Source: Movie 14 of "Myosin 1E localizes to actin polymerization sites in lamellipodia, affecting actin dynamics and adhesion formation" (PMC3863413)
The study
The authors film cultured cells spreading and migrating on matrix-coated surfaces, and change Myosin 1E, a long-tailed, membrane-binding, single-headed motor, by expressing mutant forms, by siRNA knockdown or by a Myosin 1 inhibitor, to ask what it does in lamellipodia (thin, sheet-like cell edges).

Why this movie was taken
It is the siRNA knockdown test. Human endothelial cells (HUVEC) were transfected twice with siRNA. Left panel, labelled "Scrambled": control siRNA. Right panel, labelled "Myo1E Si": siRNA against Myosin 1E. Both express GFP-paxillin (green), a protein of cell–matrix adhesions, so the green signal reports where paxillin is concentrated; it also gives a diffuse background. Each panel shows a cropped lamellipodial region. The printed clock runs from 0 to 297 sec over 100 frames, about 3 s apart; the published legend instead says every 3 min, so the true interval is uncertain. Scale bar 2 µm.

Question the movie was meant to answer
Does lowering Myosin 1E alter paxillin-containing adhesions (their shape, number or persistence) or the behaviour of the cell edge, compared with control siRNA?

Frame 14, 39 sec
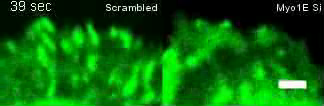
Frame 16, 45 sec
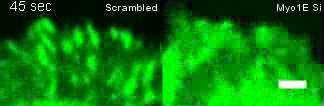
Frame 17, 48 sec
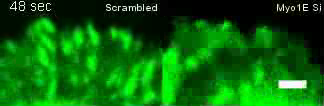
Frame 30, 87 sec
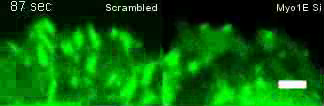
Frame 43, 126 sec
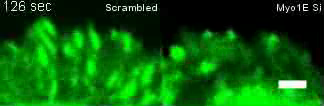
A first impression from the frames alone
The inner focus creeps, reverses sideways direction and then moves in a burst, as the outer flank loses its rearward extension. Frames: from 0 to about 66 sec the inner focus creeps rearward and slightly toward the outer flank. From about 99 to 135 sec it runs the other way, covering roughly 1 µm along the band, clearly faster than before. In the same window the bright bar at the outer flank loses its rearward part, rounds up and starts moving inward. The earlier notes give the net movement but not the reversal or the shared onset. Inference: the outer flank may have been a lateral anchor, so that when it let go, tension stored along the band pulled both structures inward. That would make retraction partly a lateral failure at one corner and not a uniform rearward pull. Alternatives are one travelling fold carrying both, or a shift of the specimen, although the margin foci and cell-body boundary move much less in this window.

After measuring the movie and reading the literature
Two adhesions at one cell corner move together
In one cell depleted of Myosin 1E, an adhesion inside the cell corner and the front part of a large adhesion at the cell's side began moving within about one frame of each other, once, but what caused this is not known.

The cause of this event cannot be tested here: the files hold one knockdown cell, no actin or force marker, and a flank adhesion cut by the panel edge. The one causal test that could be run, whether the flank fails first, came out mixed.

What is seen is one paired event in one of one knockdown cell. The inner paxillin focus creeps at about 0.5 µm/min, then from frame 34 runs sideways for about 1.2 µm at about 2 µm/min. The outer mass changes course at the same fitted frame. An unwindowed scan finds the same jump in velocity in both at frame 34, well above anything in the three margin foci. It is not a specimen shift, since nearby patches in the cell body and bar tail hardly move. The coincidence is not unique, however: each object has another large jump that is not shared.

Two corrections are needed. The mass first moves sideways and forward while its tail stays put, and turns rearward only at about frame 42. The sideways reversal before the burst is small, about 0.2 µm, partly crosses an image flash, and falls about 15 frames earlier.

A head moving forward off a fixed tail suggests release from a rearward pull. The outer side of the neck fades well before the burst, which favours the flank going first. The inner side, nearer the focus, parts only after the burst has begun, which does not. The focus also keeps its speed for about ten frames instead of recoiling and slowing, and the two bodies separate. I therefore favour a local coupled change at the corner, with the flank as trigger less likely than not. A shared contractile or disassembly signal, slip of the inner focus first, and chance all remain. The margin was already retracting, so this does not explain the whole retraction.

The paper shows the before and after states of this cell in Fig. 7D and arrows the rounded mass as a circular adhesion; the passages read do not describe the paired event. Fig. 7D's minute labels support the 3 s clock. Neither of two other movies opened showed a matching event, though Movie 13 was searched only in part.

Spontaneous stress-fibre failure, adhesion sliding and edge collapse from weak adhesion are known. What remains new is one well-timed pair, worth a check in uncropped data with an actin marker and more cells.

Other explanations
1. Common cause (contractile pulse or local disassembly acting on both), about 30%. For: sustained speed; inner neck intact at onset. Against: confined to one corner; bar tail and near body patch still. It overlaps with coupling in the broad sense.
2. Inner focus slips first and helps tear the flank, about 20%. For: inner side of the neck parts after the burst begins. Against: outer side of the neck fades from about f18 on; onsets are not separable.
3. Chance coincidence of two independent slips, about 15%. For: one event; each object has another large, unshared jump. Against: equal jump at the same frame, neighbours about 1.6 µm apart.
4. Travelling fold, about 8%. For: inner focus lengthens in f37-47. Against: diverging paths, growing separation, compact spots.
5. Paxillin gain and loss at opposite ends rather than sliding, about 10%. For: lengthening. Against: patch match 0.97 through the move.
6. Stage shift, focus or codec artefact, about 2%. Against: still patches, different vectors; flash at f15-17 and refresh near f30-31 precede onset.
These overlap and are not meant to sum to one.

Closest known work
Nearest opened: PMC3749209 (passages read): spontaneous stress-fibre strain sites in fibroblasts; failed repair gives "rapid and permanent retraction of the two ends". Same: spontaneous local mechanical failure with paxillin imaged. Differs: break within an actin fibre, actin imaged; the passages read do not describe two adhesions starting together. Left as new: one paired onset in a Myosin 1E-knockdown cell.
PMC3863413 (opened): same cell; reports retraction and round, dynamic adhesions; not the paired event.
PMC8007706 (passages read): mutant beta3-integrin adhesions slide rapidly inward. Same: sliding of weakly anchored adhesions. Differs: steady, not a burst tied to a neighbour.
PMC2684528 (passages read): Nudel knockdown shrinks cell edges through weak nascent adhesions. Differs: gene, cells, no paired onset.
PMC3711034 (abstract only): paxillin at damaged stress fibres.

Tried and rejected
Rejected: that the mass 'starts moving inward' at onset; that a clear reversal coincides with the burst; that the flank fails wholly before the burst. The first margin tracker (m2) jumped onto the inner focus and was replaced. The gradient-based body boundary was noisy. Cross-movie automatic tracking cannot separate identity swaps from bursts, so it gives no rate; its Movie 15 DMSO top hit looked like a swap, and the Movie 13 hit beside a bar showed no visible jump. An earlier census script returned no output. Seven searches found no paired-onset report.

